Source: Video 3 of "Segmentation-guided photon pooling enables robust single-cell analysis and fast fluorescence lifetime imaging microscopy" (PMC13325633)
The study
The authors test a way of analysing fluorescence lifetime images of living cells in which all photons from one region (a cell or part of a cell) are pooled into a single decay before fitting, instead of fitting each pixel.

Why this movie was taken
It applies the method to organelles in moving cells. The cells are beating cardiomyocytes differentiated from human induced pluripotent stem cells (WTC-11), day 19, stained with a MitoTracker dye (the label says Red, the paper says Orange) and imaged by two-photon microscopy. Left: intensity, NAD(P)H autofluorescence (a metabolic coenzyme) in green, MitoTracker in red. Right: NAD(P)H mean lifetime (τm), pooled within each cell's mitochondrial network, on a colour scale from 500 ps (blue) to 2000 ps (orange-red). Masks come from thresholded MitoTracker combined with hand-drawn cell outlines. The printed clock runs from 0 to 59 s, about 1 s per frame, 60 frames. The field is stated as about 120 µm; no scale bar.

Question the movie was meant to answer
What is the mitochondrial NAD(P)H lifetime in each cell over time, and how does it compare between cells?

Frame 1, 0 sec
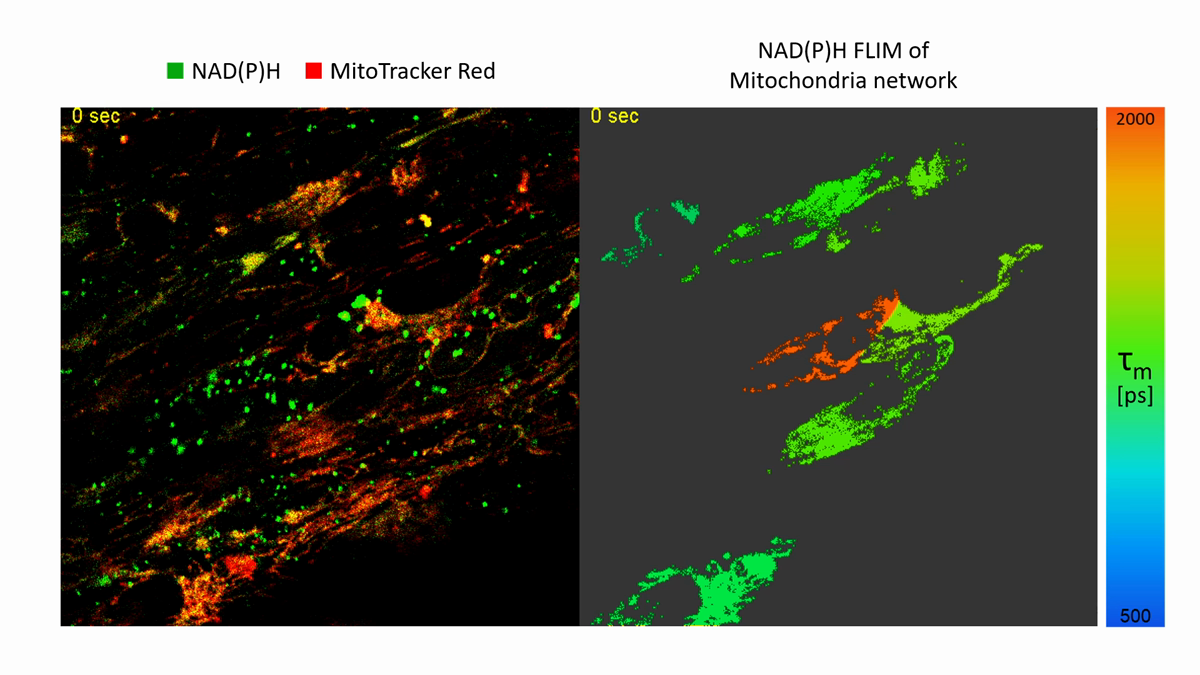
These are human iPSC-derived cardiomyocytes. In adult heart nearly all ATP comes from mitochondria oxidising NADH and other carriers, but iPSC-derived cells are usually immature and lean heavily on glycolysis (PMC9308297), so how far these mitochondria power the beating is unknown. In heart cells, calcium can also stimulate the dehydrogenases that regenerate NADH. Free NAD(P)H has a short fluorescence lifetime and most enzyme-bound forms a longer one, so the mean lifetime mainly reports binding balance and partners, not respiration rate directly. The experiment asks whether each cell's mitochondrial pool holds a steady value as the cell moves, and how cells differ.

At the start, mitochondria form elongated strands sharing one orientation, probably packed along myofibrils, with denser clusters around dark, rounded areas that are probably nuclei. MitoTracker and NAD(P)H overlap in many networks, as expected for coenzyme-rich mitochondria. Round NAD(P)H-channel granules lack MitoTracker; they may be lipofuscin-laden lysosomes or lipid droplets, and masking should largely exclude them.

The cells already differ: most analysed networks read roughly 1130–1400 ps, while one central cell sits near the 2000 ps ceiling beside neighbours at about 1330–1400 ps. That cell may hold more bound NAD(P)H, but dye bleed-through or nearby lipid droplets, which can carry a very long-lifetime signal (PMC4438616), could also lengthen it. One frame cannot show beating.

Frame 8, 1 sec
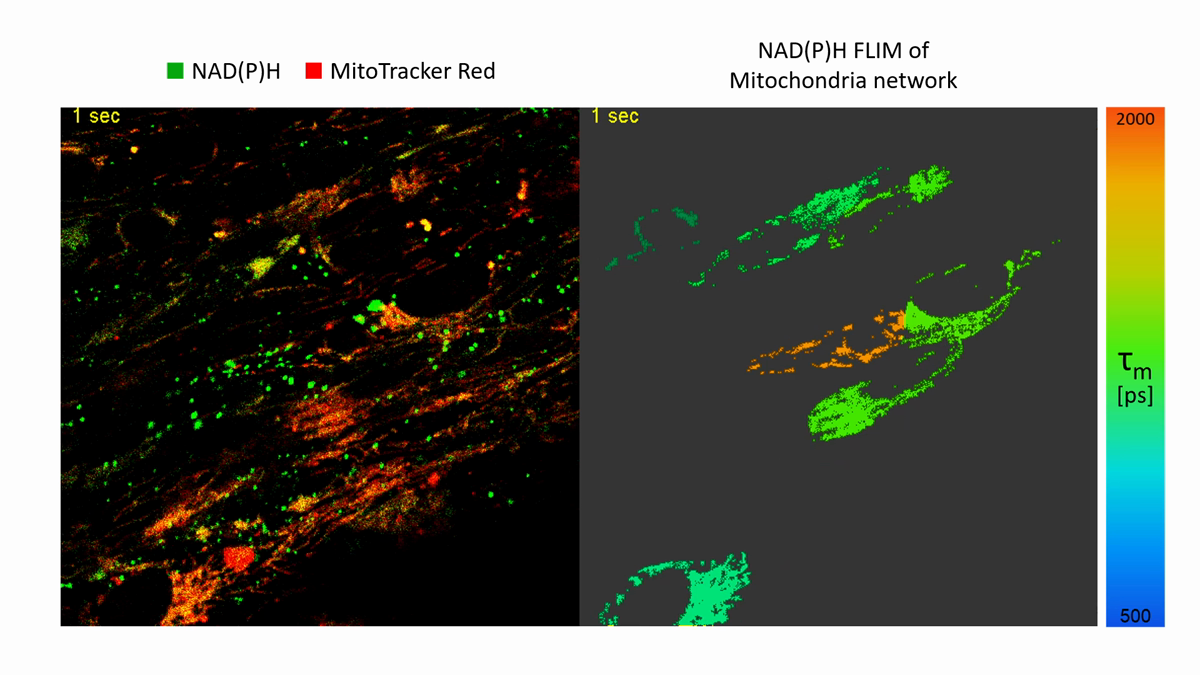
The cardiomyocytes have shifted within one second, probably by contracting or by being pulled by beating neighbours. The lower central network moves roughly 6–7 µm, up toward its neighbours, while the upper networks move slightly down. These opposing shifts argue against stage drift and fit mitochondria carried passively by the myofibrils and cell body around them. Two frames cannot say whether this is shortening or recoil, and one frame per second undersamples beats.

The ranking of cells holds: the central outlier remains longest, though its mitochondrial lifetime falls from near 2000 to roughly 1800 ps. Several others also drop, by perhaps 50–100 ps. A larger free NADH fraction, for example from calcium-stimulated dehydrogenases, would shorten lifetime, but motion also changes which mitochondria lie in focus. The masks have changed too: the outlier's network is sparser, and the bottom cell's no longer includes an adjoining MitoTracker-rich cluster. The decline is therefore not yet evidence of a metabolic response.

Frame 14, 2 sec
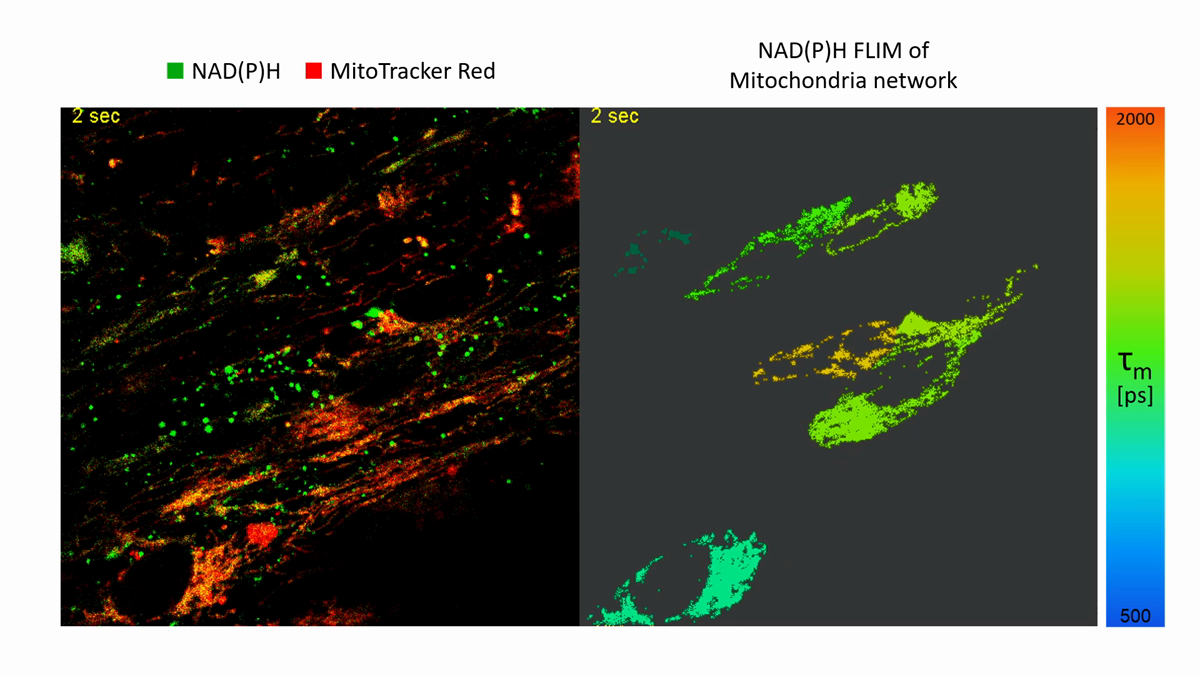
The sheet is probably shortening or being pulled inward. The bottom cell and a MitoTracker-rich cluster beside it move about 7–8 µm toward the centre, while the upper network moves about 5 µm toward them, so the distance between the two ends falls from about 91 to 80 µm. The central networks and granules between shift only 1–2 µm. This convergence, partly along the strand axis, fits contractile force pulling mitochondria passively, although uneven recoil between samples is still possible.

NAD(P)H lifetime does not track this motion. The bottom cell moves most yet stays near 1090 ps, even though more of its perinuclear network is now included. The central outlier falls again, to about 1700 ps, but its two neighbours rise to about 1400–1450 ps and the upper networks lengthen by roughly 120–140 ps, reversing their earlier dip. That reversal weakens the idea of a shared calcium-driven rise in free NADH. Changing masks, focus and limited photons could explain these swings, while the outlier remains longest.

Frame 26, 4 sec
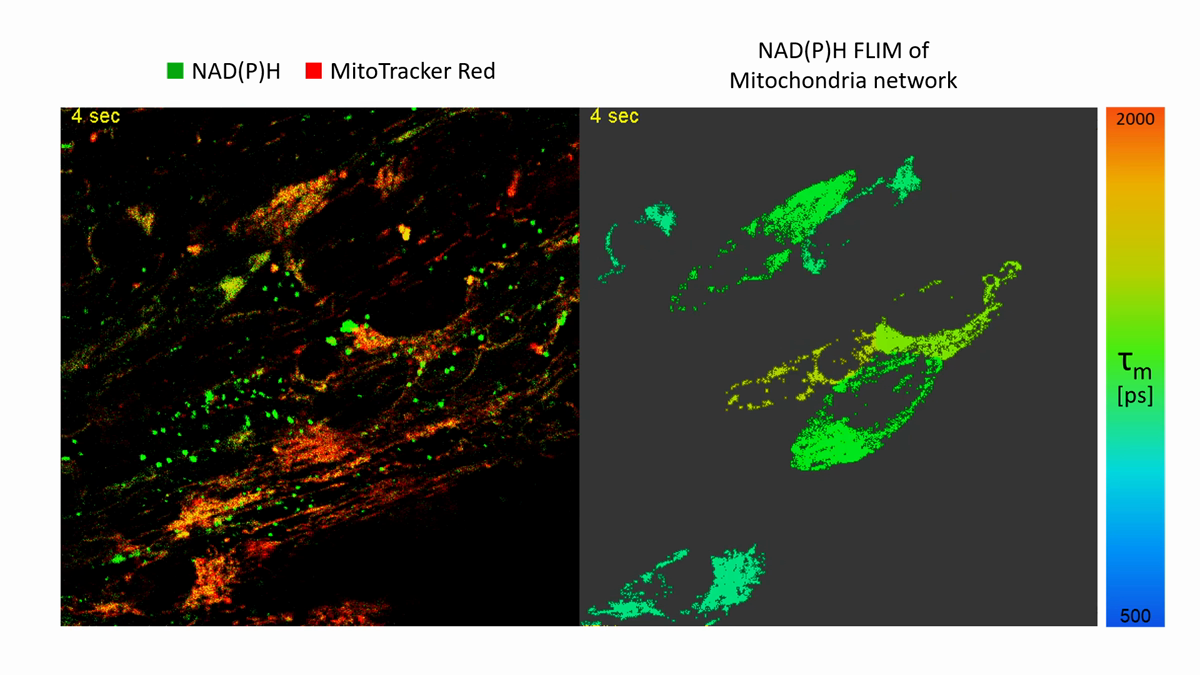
The sheet is probably relengthening in its upper part while its lower part is still drawn in. The upper network moves back up about 5 µm, while the central cluster and the network below it move 6–7 µm down and along the strands, widening the gap between upper and central networks by about 4 µm. The bottom cell moves only about 2 µm and stays displaced inward, so the lower network comes about 6 µm closer to it. The cells therefore do not return together, although each image is built up over about a second and its parts need not be simultaneous. Contracting cells also thicken and tilt, which probably explains why mitochondria-lined dark spaces, likely perinuclear, now enter the section and the upper network fills in.

The pooled lifetimes move without a common pattern. The outlier continues down to about 1500 ps, only 100 ps above its right-hand neighbour, which drops to roughly 1170 ps at 3 s and recovers to about 1400 a second later. The upper-right cell falls toward 1130 ps as its mask becomes sparse fragments beside a dark oval, whereas the bottom cell stays near 1090 ps. A brief binding shift is possible, but changing sampling and few photons are likelier. The outlier's distinction is therefore less secure than it first appeared.

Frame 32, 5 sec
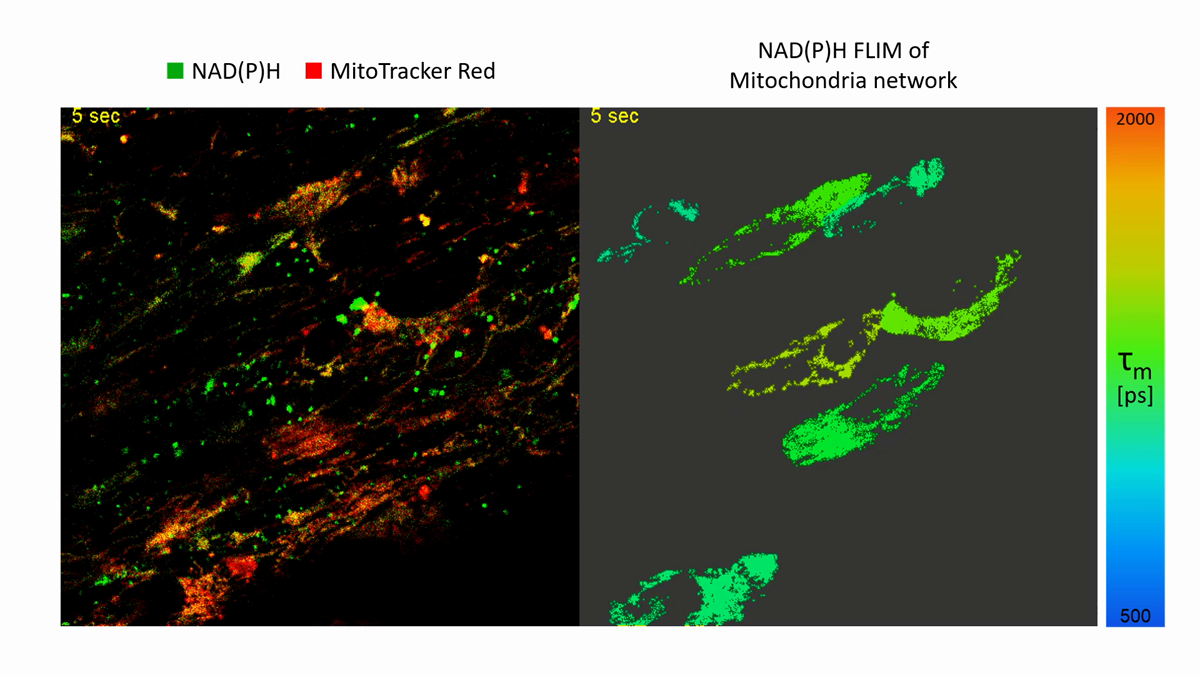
The sheet completes its return: every network lies within about 1 µm of where it stood at 0 s, as expected if the cells recoil elastically after contracting. The upper network slides about 4–5 µm one way along the strands, the bottom cell and its adjoining MitoTracker-rich cluster about 5–6 µm the other way, and the ends separate by about 7 µm. The central perinuclear cluster moves up about 5 µm with its granules, while the network below it shifts only 2–3 µm. Mitochondria in that lower network line up in clearer parallel rows, consistent with packing between extended myofibrils, although a focus change could also reveal them.

The mitochondrial NAD(P)H pools barely respond: each changes by no more than about 100 ps. The central outlier, near 1475 ps, is only about 110 ps above its right-hand neighbour, and the upper-right and bottom cells stay short. The bottom cell holds about 1120 ps even as its mask regains the adjoining cluster, suggesting that its short lifetime does not depend on that sampling.

MitoTracker is about 15% dimmer than in the same position at 0 s. Since the cells lie in the same place, bleaching or dye loss is likelier than beat motion.

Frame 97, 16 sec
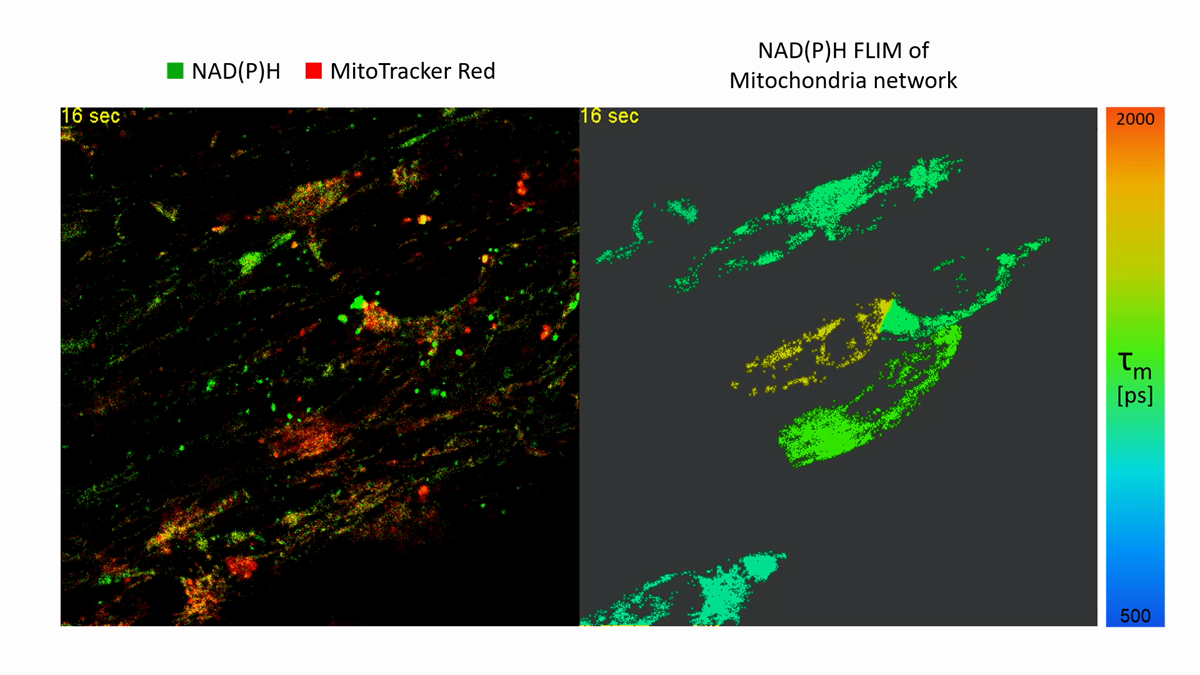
The cardiomyocytes keep beating without net rearrangement. After eleven seconds of excursions, all tracked networks lie within about 1 µm of their positions at 5 s, as expected if elastic cells carry their mitochondria back each cycle. The upper network is drawn in at 7 s, at rest at 8 s and drawn in again at 9 s, so at least some beats last under two seconds and are undersampled.

MitoTracker strands dim and brighten between beats, probably by moving through focus. In this same position MitoTracker is about 30% dimmer than at 5 s and the NAD(P)H channel about 10% dimmer, so there is also a lasting loss: photobleaching is likeliest, and falling membrane potential is not excluded.

The bottom cell's mitochondrial NAD(P)H stays near 1070–1170 ps. The central outlier ends near 1575 ps and is again clearly longest, after one jump to about 1950 ps at 14 s. Its mask was sparse then, but equally sparse at 7 s when it read about 1545.

Its right-hand neighbour swings between roughly 1120 and 1430 ps. The mitochondria between it and the lower cell change masks: now the lower cell includes them and reads about 1285 ps, while the neighbour reads about 1145. Changing cell assignment may contribute; second-scale metabolic switching has no independent support.

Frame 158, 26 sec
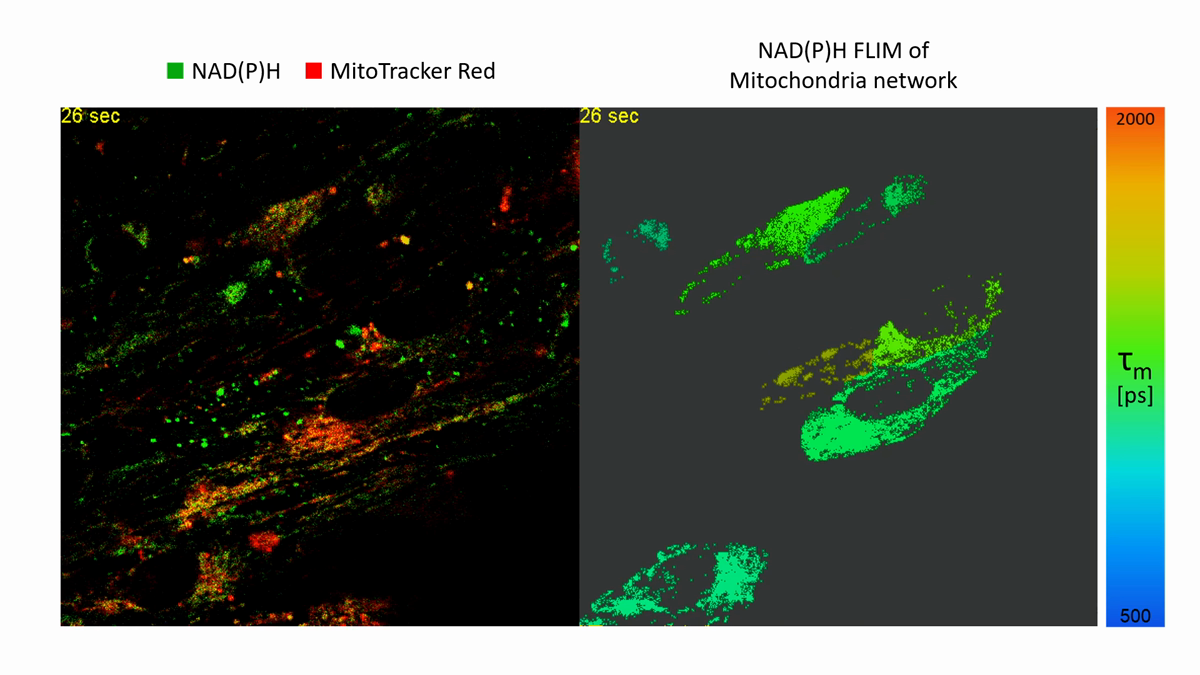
The cardiomyocytes keep cycling through the same mechanical states without remodelling. The section now catches them drawn together: the upper and central networks lie about 5–7 µm closer to the lower cell, whose mitochondria ring a dark oval, probably its nucleus. This ring opens in drawn-together positions and partly fills as the sheet spreads, consistent with beating tilting the cells through focus. MitoTracker is more than 40% dimmer than in a similar drawn-in position at 3 s, so its fading continues alongside the beat.

The outlier's mitochondrial NAD(P)H mostly reads 1400–1650 ps, but jumps to about 1890 ps at 23 s and falls back within a second. Its mask hardly thins and the cells are spread much as at 16 s, so neither sparse sampling nor beat phase readily explains the jump; lifetime noise in a small photon pool remains likely.

The bottom cell again holds about 1070–1130 ps. The right-hand neighbour stays near 1350–1400 ps over the last three seconds and the lower cell near 1150, reversing their order at 16 s. At 23 s the mitochondria between them were similarly divided yet the order was already reversed, so mask reassignment alone does not explain it.

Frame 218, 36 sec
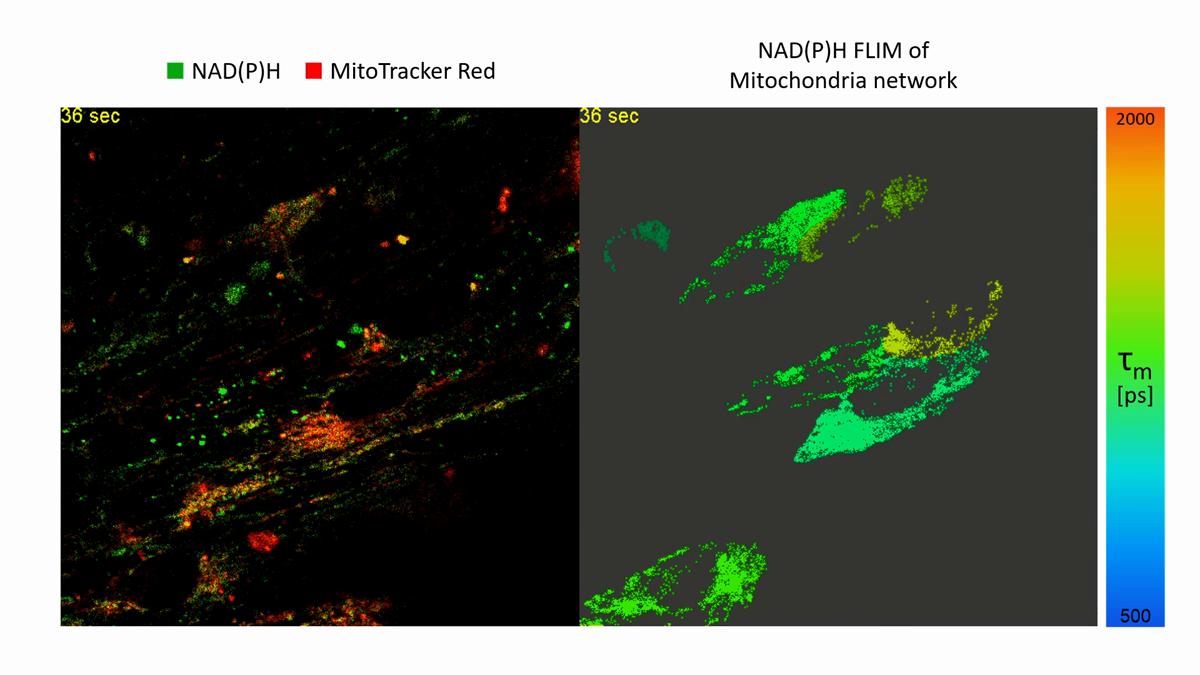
The cardiomyocytes keep beating elastically: after ten more seconds their networks return to within about 1–2 µm of their places, with no sign of lasting shortening, and the lower cell's mitochondria still ring the probable nucleus. Both signals are nearly a fifth dimmer than in this position at 26 s.

The cells' NAD(P)H ranking is less stable than their shape. The outlier reads mostly 1400–1550 ps, with a brief rise to about 1780 at 29 s, then drops within one second from about 1500 to 1190, while its right-hand neighbour jumps from roughly 1170 to 1500. The two adjoining cells almost exactly exchange values, so swapped or redrawn masks are a possible cause as well as noise. The upper-right cell also rises, from about 1110 to 1410. Cells moving in opposite directions argue against one shared calcium or beat-linked response. The lower cell's dense network mostly holds about 1100–1150 ps while these sparser pools swing most, so limited photons probably contribute, although brief local binding changes cannot be excluded.

The bottom cell lengthens from about 1100 ps at 32 s to 1160–1330 over the last four seconds, and now reads longer than the lower cell. This could be metabolic drift, different mitochondria in focus, or masks changing as the dye fades.

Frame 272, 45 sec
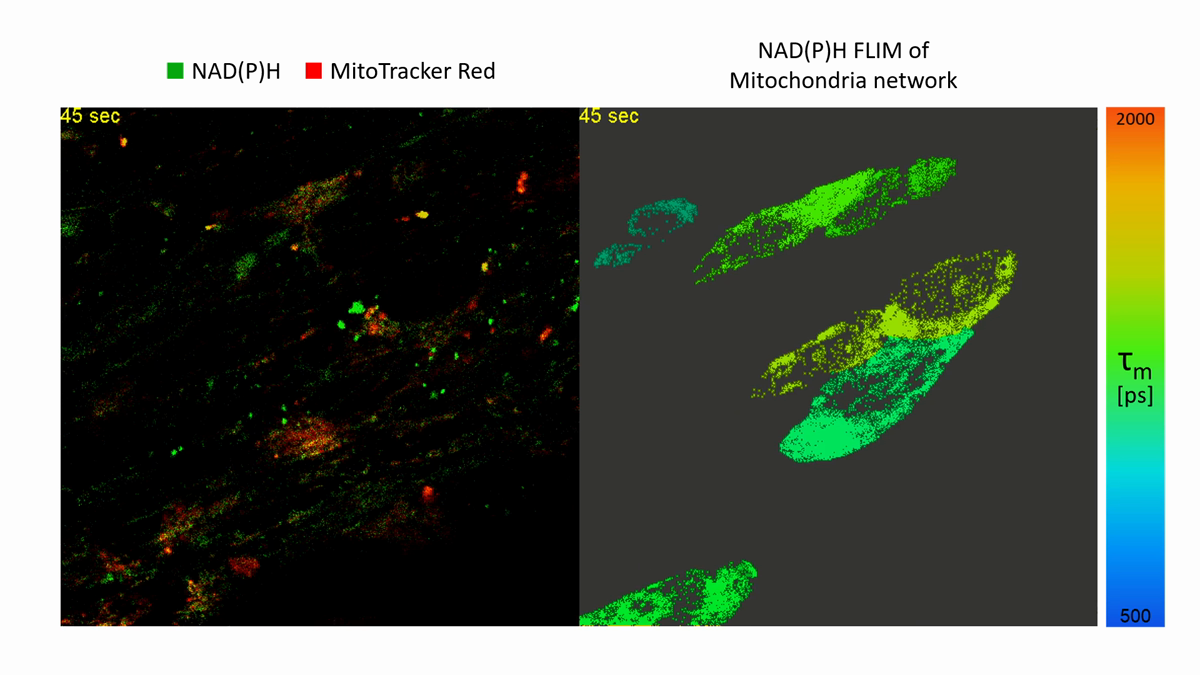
The cardiomyocytes are still beating and returning elastically, and this frame catches them spread along the strand axis, within about 2 µm of where they stood at 0 s. Compared with 36 s, the upper network lies about 8 µm one way, the bottom clusters about 5–7 µm the other, and the lower cell between them only 3–4 µm away. Strands that were sharp a second earlier are dim and smeared, partly because this position always images them poorly. But MitoTracker is also about 15% dimmer than in the same position at 38 s, so fading continues; bleaching is likelier than depolarisation, which this dye cannot rule out here.

The masks fill in here, yet NAD(P)H lifetimes do not all shift together. The outlier's drop at 36 s reversed within a second; it peaked near 1640 ps at 41 s, dipped to about 1340 at 42 s, and is now level with its right-hand neighbour at about 1455. The lower cell's dense network holds about 1080–1190 ps throughout, probably because it supplies the most photons, or because of its own coenzyme binding balance. The smallest network swings from roughly 1030 to 1510 ps, as expected with few photons.

The bottom cell alternates between about 1140–1190 ps (37, 42, 44 and 45 s) and 1230–1370 in between, so its lengthening is not a smooth metabolic drift.

